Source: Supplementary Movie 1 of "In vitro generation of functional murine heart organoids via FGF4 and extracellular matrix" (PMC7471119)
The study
The authors grow embryoid bodies (balls of cells) from mouse embryonic stem cells on a gelled laminin-entactin matrix, in serum-free medium with the growth factor FGF4. BMP4, BIO (a Wnt activator) and LIF are added from day 9. They ask how far the resulting organoids resemble the developing mouse heart in shape, cell types and function.

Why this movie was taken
It is part of the basic description of the organoids made with the standard protocol. It shows one whole, live organoid at day 11 of culture in a single panel. The view is ordinary light microscopy, with the tissue bright on a dark background; the paper does not state the illumination. No fluorescent marker or drug is mentioned, so the colours do not report any molecule. The cells are presumably wild type; the exact stem cell line is not given. No clock, scale bar or labels are visible in the frames seen, and the frame interval is not stated. The paper does not name the individual parts seen here.

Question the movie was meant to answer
What is the overall form of the organoid at this stage, and does any part of it move or change shape over time without being stimulated, and if so, where and in what pattern?

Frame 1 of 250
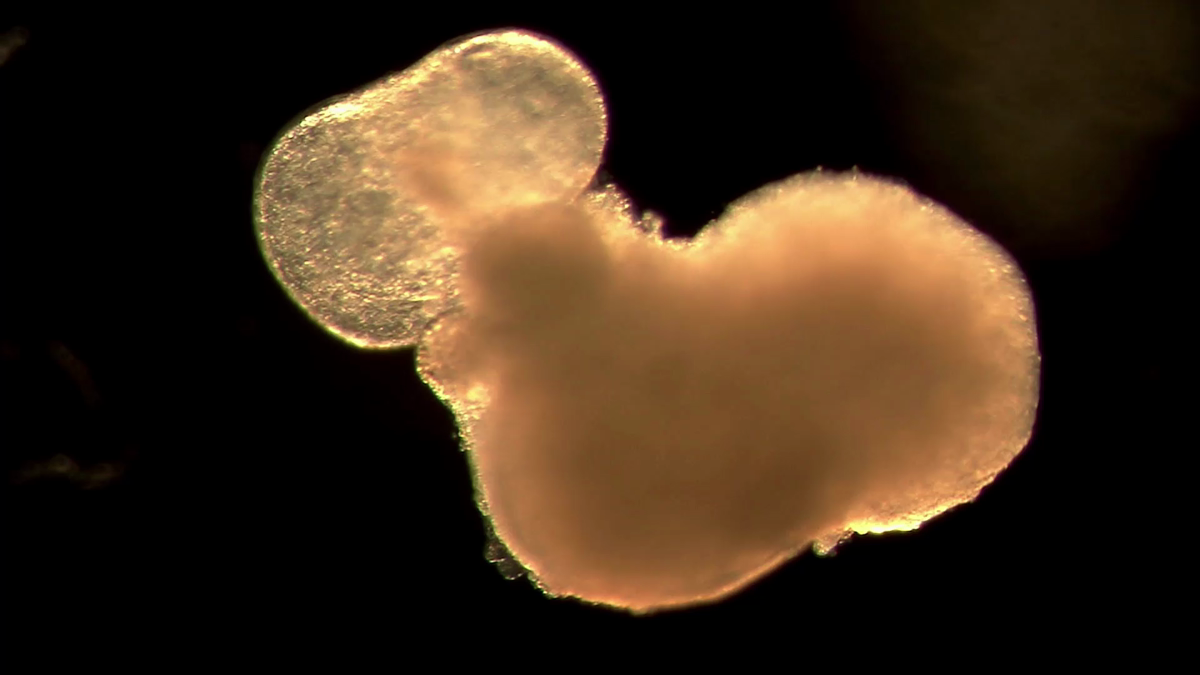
By day 11 the embryonic stem cells have built one organoid with two very different parts. A dense, multilayered body scatters and absorbs too much light to see through, and it bulges into broad lobes on either side of a cleft. Joined to it by a narrower neck is a translucent, two-lobed sac with a sharp, smooth rim, probably a thin cell layer around fluid. Loose, rounded cells fringe the cleft and parts of the dense body's edge, perhaps cells being shed, while the sac's surface looks sealed like an epithelium.

FGF4 and the laminin-entactin matrix were supplied to support cardiac development, with BMP4, Wnt activation and LIF added two days ago. In embryonic mouse heart muscle, immature cardiomyocytes fire spontaneously; gap junctions carry each action potential to neighbours, and calcium release drives sarcomere shortening. If such muscle is present and coupled here, a region should shorten and relax rhythmically without stimulation, and the place where movement begins and how it spreads would hint at the muscle's location and coupling. Passive tissue could be tugged along too.

This single frame cannot show whether any muscle is contracted or relaxed, nor which part is cardiac; the outline is the baseline for judging movement.

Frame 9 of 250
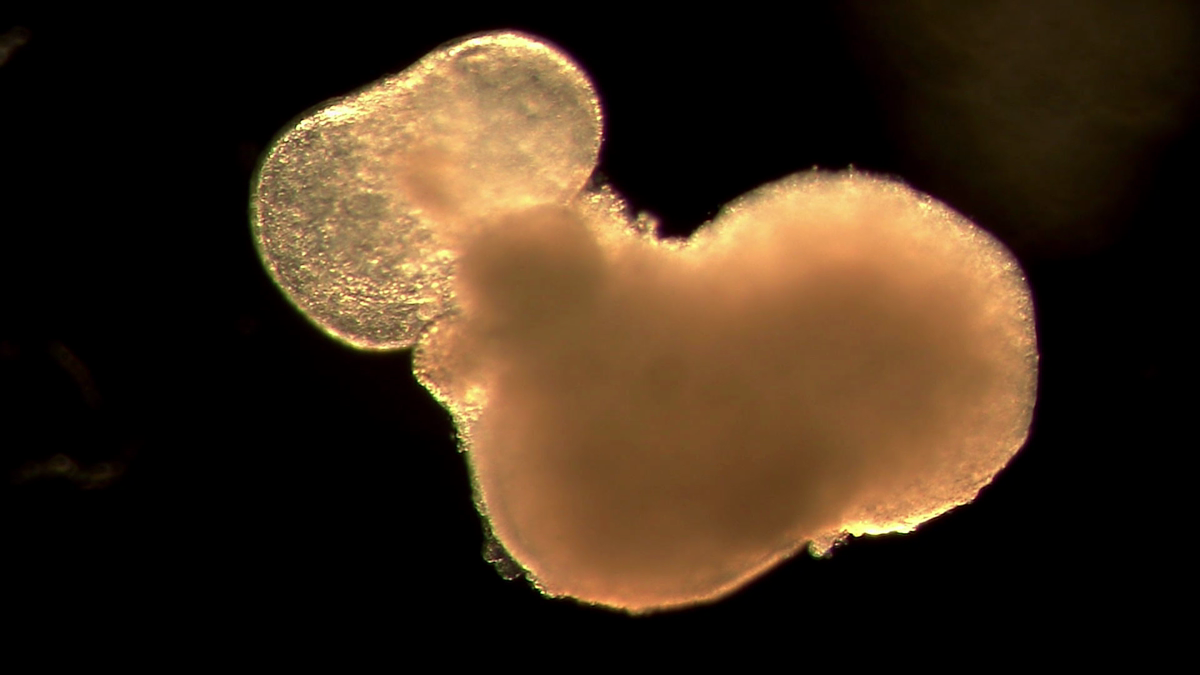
The organoid is probably relaxing from a contraction that was already under way when the movie opened. In frames 1 and 2 the sac and cleft lie farthest from the sac side, while the upper rim of the far dense lobe, sunk at frame 1, lifts back outward. From frame 3 the sac, the knob at its base and the dense body slide together toward the sac side. They cover half the distance by about frame 4 and only creep from frame 6 to 9. A quick start with a long tail fits calcium being pumped out of the cytosol and stretched tissue recoiling better than a steady drift through the medium, although settling after a nudge could look similar.

The debris outside barely moves, so the tissue itself moves rather than the camera or stage. The dense body's lower margin shifts only about half as far as the sac, so the organoid turns or bends slightly as it returns. A rounded, opaque knob of tissue sits where the dense body meets the sac, and any pull there could be passed to the thin sac wall. One return movement cannot establish a rhythm.

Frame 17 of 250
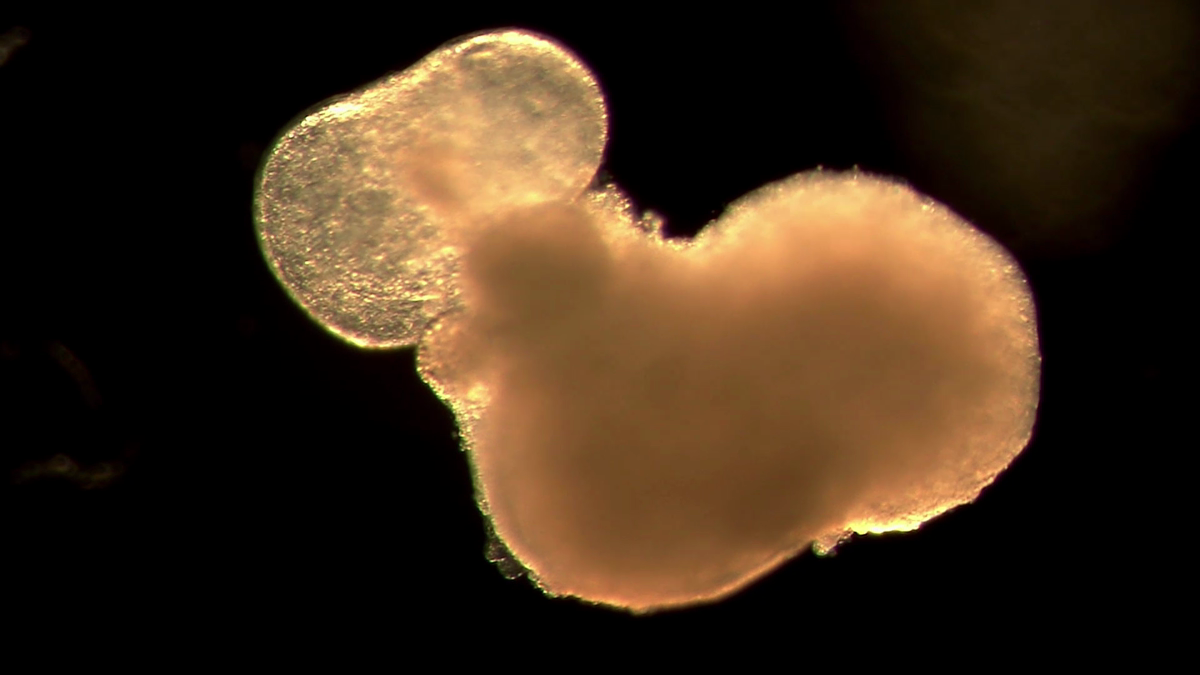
The organoid rests and then contracts, and the first tissue to move is the far dense lobe. All parts are nearly still through frame 14. At frame 15 the upper rim of that lobe sinks inward, while the sac and cleft have barely shifted. Over frames 16 and 17 the sac, the knob and the cleft move together away from the sac side, and the lobe's rim rises again. The crest of the rim sinks first and its outer shoulder is deepest a frame later, and the two draw closer as they sink. The lobe is therefore changing shape rather than simply sliding, as expected if cardiomyocytes in or beneath it shorten, though a deeper contraction tilting it could look alike.

The dense body's lower margin moves about half as far as the sac, so the organoid also turns slightly. The debris outside stays put, which argues against stage motion. The tissue ends close to where it lay in frames 1 and 2, which supports reading the opening movement as relaxation from an earlier contraction. The sac keeps its outline, so it looks carried along rather than squeezing itself. Repetition is needed to establish rhythm.

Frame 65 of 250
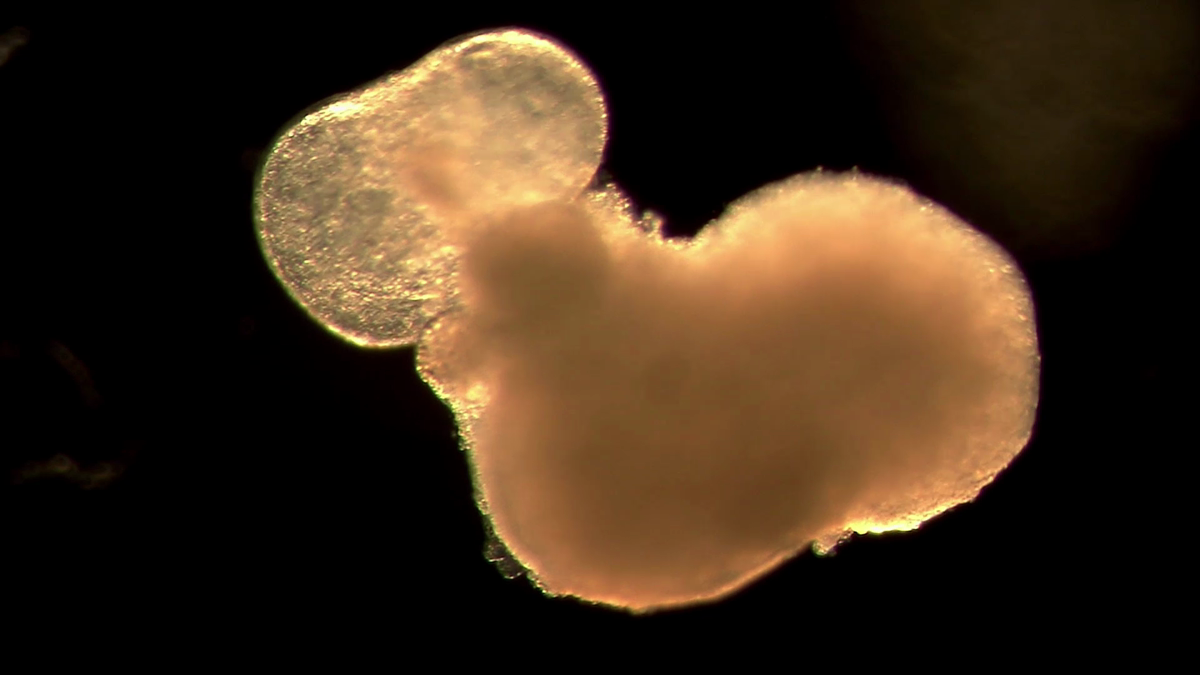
The organoid is now beating without stimulation, which fits spontaneously firing, coupled cardiomyocytes. Three more beats follow the one at 15–17. The far dense lobe's upper rim dips near frames 31, 47 and 64, and each time the sac, the knob and the cleft follow about one frame later, reaching their farthest point near 33, 49 and 65. Between beats the tissue rests close to its starting position. The spacing is close to 16 frames each time, a steady pacemaker rhythm, although the rate in seconds is unknown.

The stroke away from the sac side takes about two frames, whereas the return is half done after two or three frames and then creeps for several more. The quick phase is therefore probably contraction, as calcium release engages the sarcomeres, and the slow one relaxation as calcium is pumped away. The long hold is rest.

Because the far lobe moves first in every one of these beats, muscle probably lies in or beneath it, although its opacity hides the source. The sac keeps its outline and appears carried. Overall form is unchanged since frame 17.

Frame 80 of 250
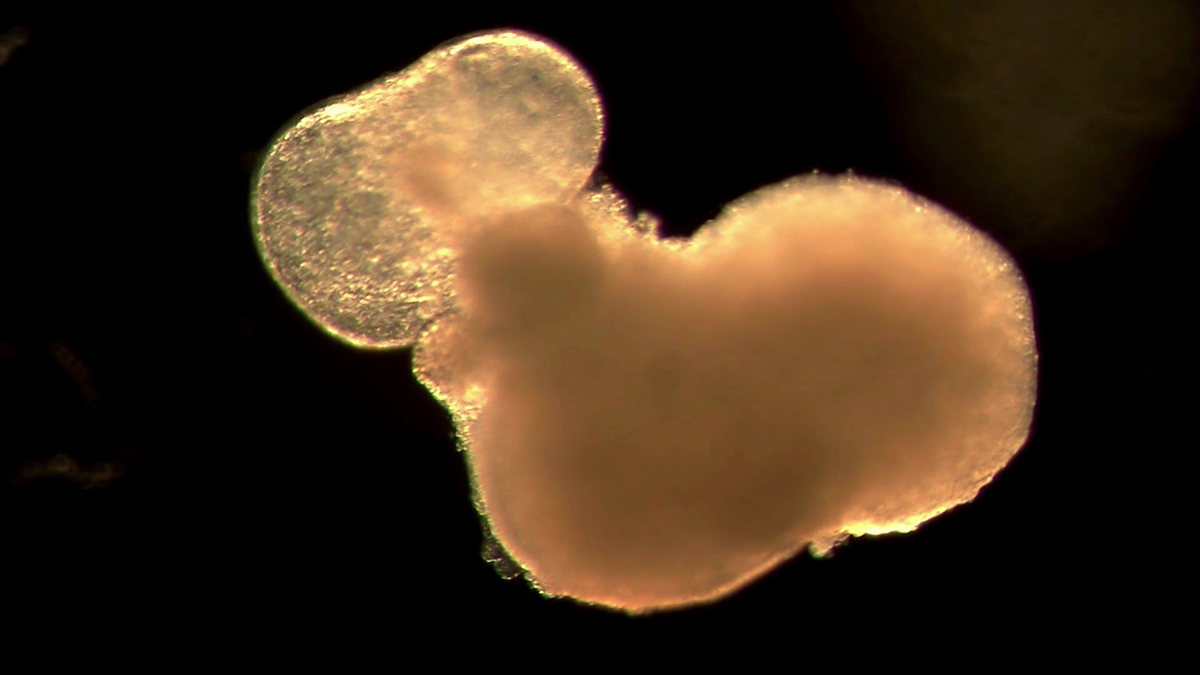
The organoid passes through another relaxation and rest, and then starts the next beat. From frame 65 to about 70, the sac and knob slide back toward the sac side and then hold there through 77, as expected if calcium is pumped out of the cytosol and the sarcomeres lengthen again. This supports reading the long hold as rest.

At frame 79 the upper rim of the far dense lobe has sunk inward again and its granular surface softens, as it did at 64; frame 80 repeats the same image. The sac and cleft have covered only a small part of their stroke. The dense lobe again moves first, which fits active muscle there and passive carriage of the sac, though a deeper contraction could be displacing this lobe too. The softened surface may be tilt out of focus or only blur from the movement, so the inward displacement is the safer sign. The timing, about 15 frames after the dip at 64, agrees with the earlier beat interval.

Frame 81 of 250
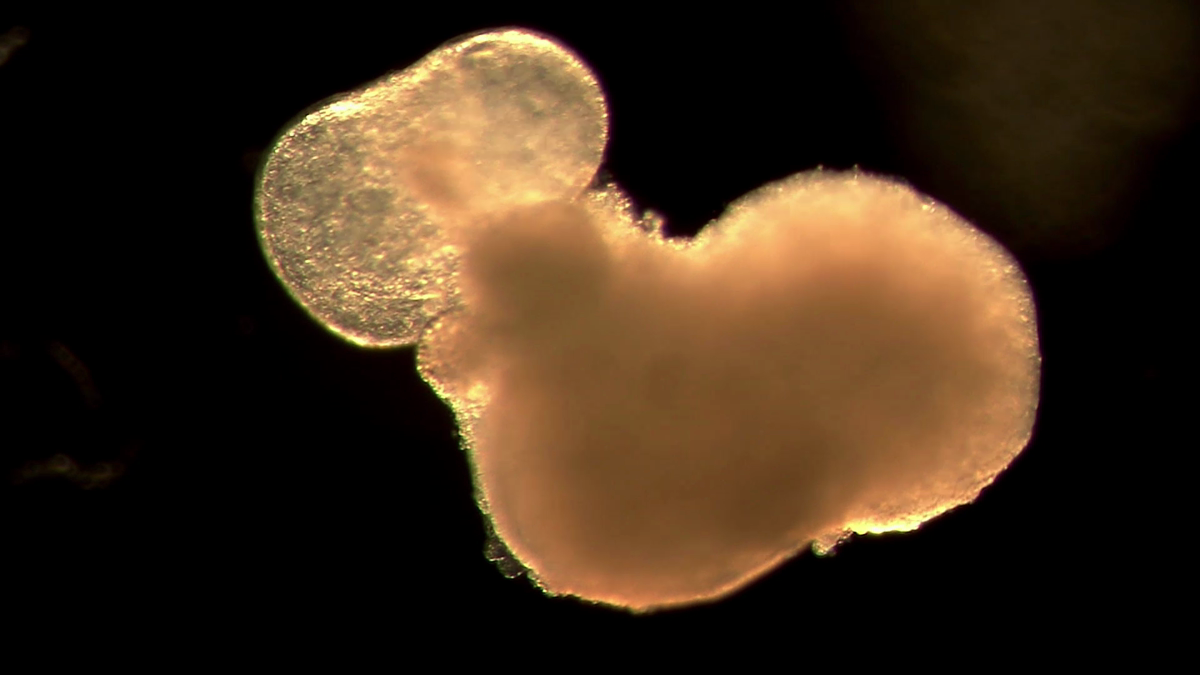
The organoid now makes the fast movement of its next beat, probably the contraction, with action potentials triggering calcium release and sarcomere shortening. The sac, the basal knob and the cleft all shift away from the sac side in one step, which probably spans two frame intervals because frame 80 repeated 79. The lower margin of the dense body moves less, so the organoid tilts or deforms as well as sliding. The loose debris outside stays still.

The crest of the far dense lobe, which dipped at frame 79, now rises back outward as it moves the same way, while the lobe's outer shoulder is still sunken. The cleft beside it moves mainly sideways, so the lobe is changing shape or tilting. This again puts the dense tissue ahead of the sac, though the repeated frame prevents timing the lead exactly here. The delay could be mechanical, or the time excitation takes to spread through gap junctions between muscle regions. The sac keeps its outline, still favouring passive carriage, but muscle in the knob or deeper tissue could drive this.

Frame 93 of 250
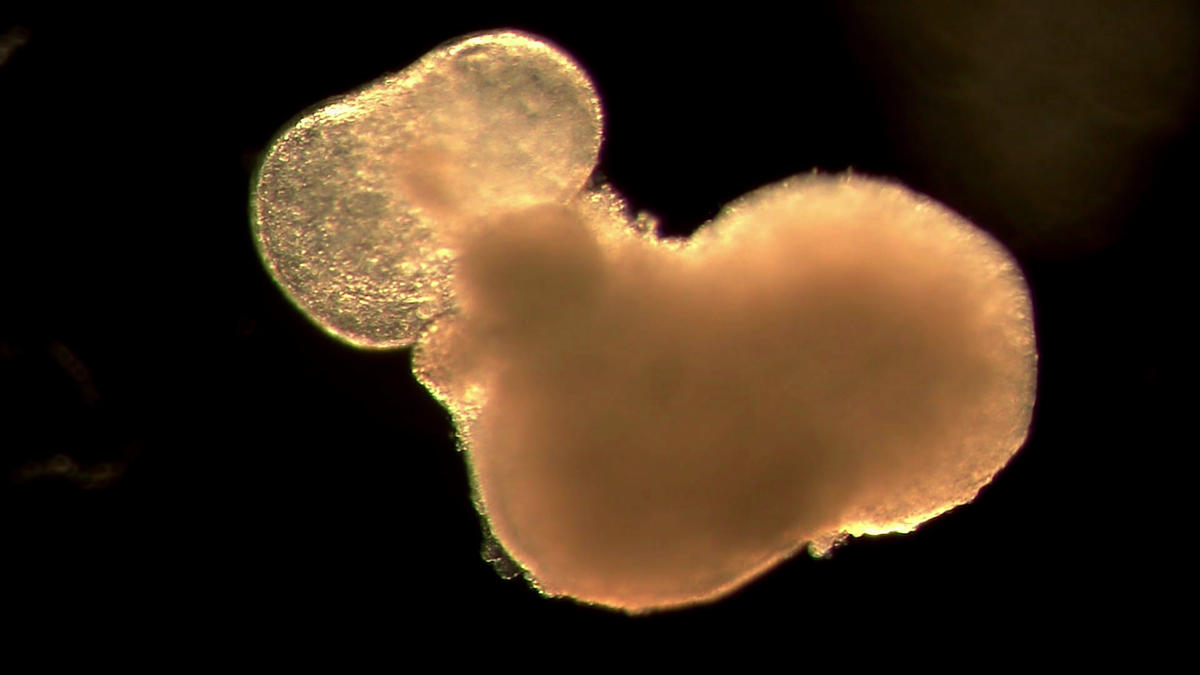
The organoid relaxes, rests, and then begins another beat. From frame 81 the sac, the cleft and the far dense lobe slide back together toward the sac side, most of the way by 85, and hold nearly still from 87 to 91. That gradual return fits calcium being pumped out of the cytosol and the sarcomeres lengthening. The long pause is probably the interval before pacemaker-like cells reach threshold again.

At frame 93 the upper rim of the far dense lobe dips and its granular surface blurs, while the sac and cleft have not moved. This is a clean view of the order seen at 15 and 79, with the lobe moving before the sac. Active muscle in or beneath that lobe, with the sac carried passively, is now more likely, though a deeper contraction tilting the lobe remains possible.

This onset comes about 14 frames after the dip at 79, slightly sooner than the earlier 15–16, which is more likely irregularity than a trend.

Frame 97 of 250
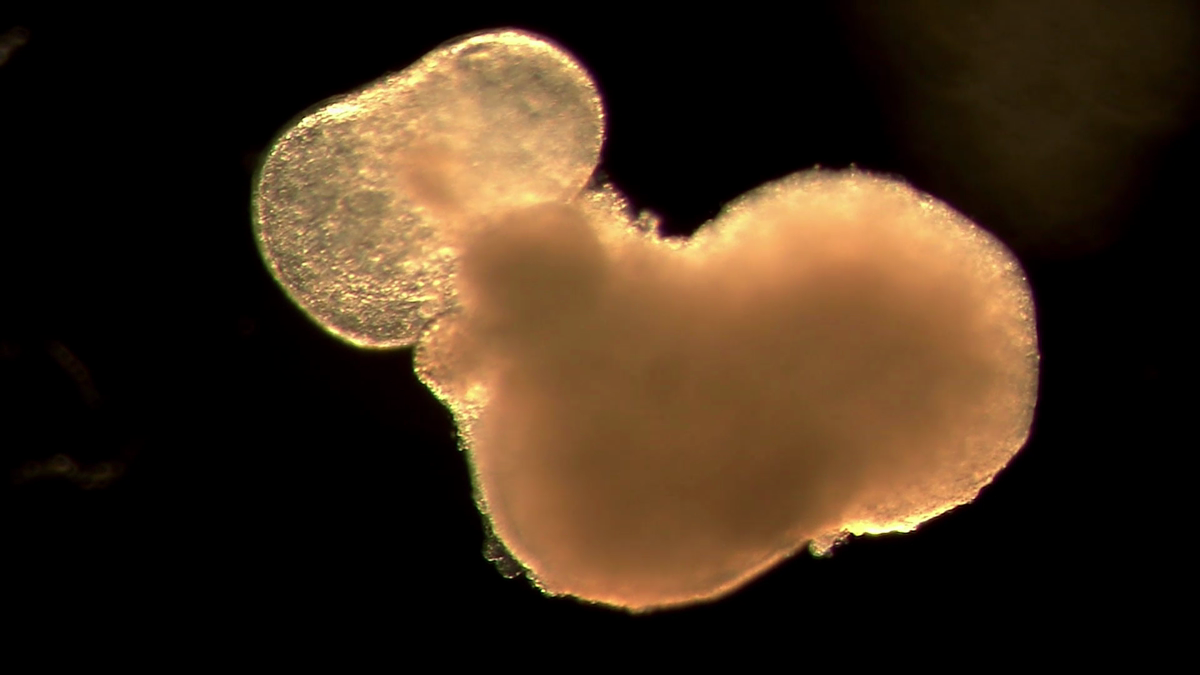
The organoid completes the contraction that the rim dip at frame 93 announced and is already relaxing by frame 97. By frame 94 the sac, the cleft and the far dense lobe have moved together away from the sac side, nearly their full distance, and they go little further at 95. They then return over 96 and 97, regaining more than half of the distance. A fast stroke and slower return fit a synchronised calcium rise that switches sarcomeres on almost at once, followed by slower calcium removal, although the step from 93 to 94 is large enough that a frame may be missing there.

At 94 the crest of the dense lobe's rim is rising again while its outer shoulder sinks deepest, and both have recovered by 96. The dip is thus a brief opening phase of the beat that passes from the crest toward the shoulder. This supports muscle acting in or beneath that lobe, though depth still hides the source. The sac's outline holds while it is displaced, which still favours passive carriage.

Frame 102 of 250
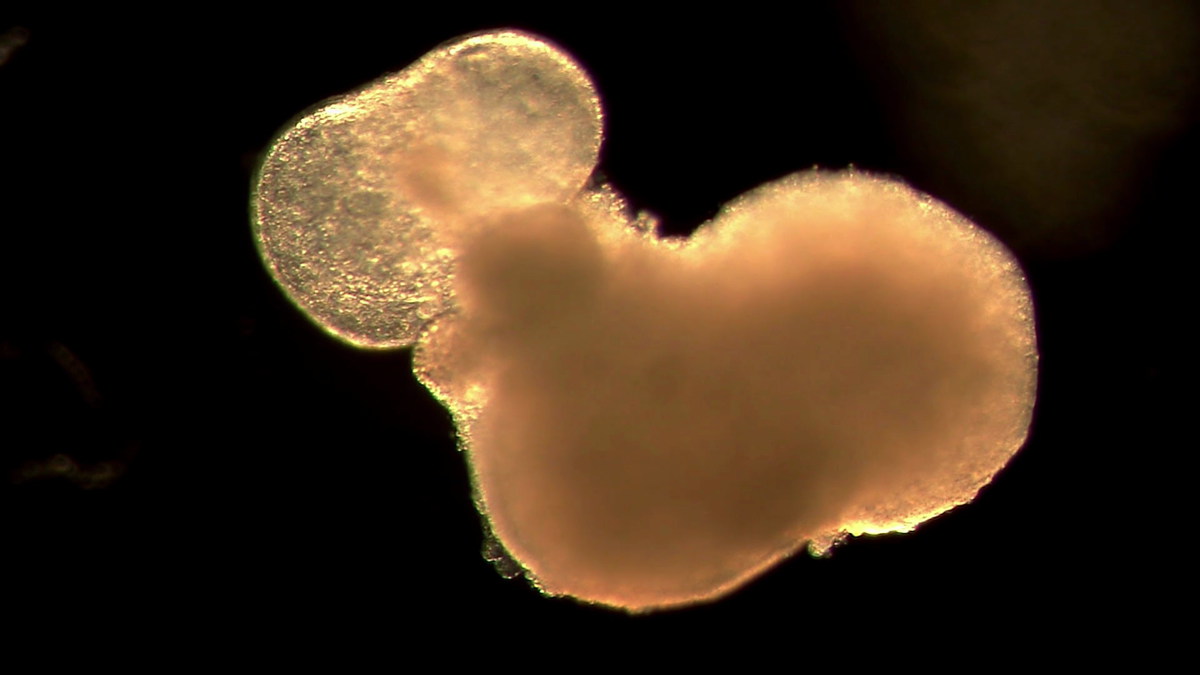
The organoid finishes relaxing and settles into rest. The sac, its basal knob, the cleft and the far edge of the dense lobe creep the last small distance toward the sac side together. No single step stands out, and they are almost still by frame 102. This slow tail fits cardiomyocytes clearing the last of their raised calcium while elastic tissue recoils, though viscous drag from the medium could also stretch it out.

The dense lobe's upper rim stays sharp and undipped throughout, so the dip seen at 79 and 93 does not recur during relaxation. That supports tying it to the start of a beat. The sac and dense body keep their outlines and return as one unit, which again gives no sign that the sac wall contracts by itself.

No new beat begins. Only about eight frames have passed since the stroke at 94, well short of the earlier 14–16, so this pause cannot yet show whether the rhythm is quickening.

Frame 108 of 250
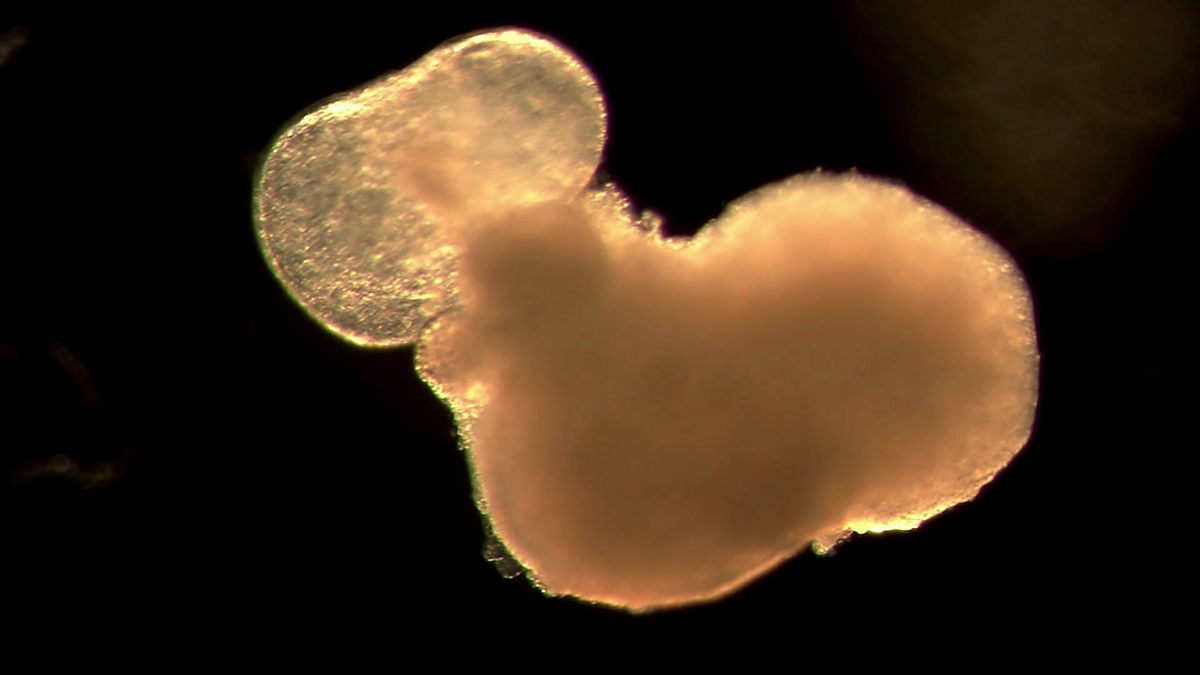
The organoid rests through about frame 105, then starts another beat. At 107 the crest of the far dense lobe's upper rim sinks and its surface softens while the sac and cleft have hardly moved. By 108 the crest is already rising and the sinking has passed to the lobe's outer shoulder, and the sac, knob and cleft have made most of their stroke away from the sac side. The dense lobe has therefore moved first again. The crest and shoulder draw closer at 107, so the lobe is deforming locally, with calcium probably still rising as more sarcomeres shorten.

A lead of about one frame still fits muscle in or beneath this lobe tugging a passive sac, or excitation reaching other muscle a little later, and a deeper contraction tilting the lobe remains possible.

The dips at 79, 93 and 107 are 14 frames apart each time. This weakens the idea of progressive quickening and fits a fairly regular pacemaker, slightly faster than the earlier 15–16 frames.

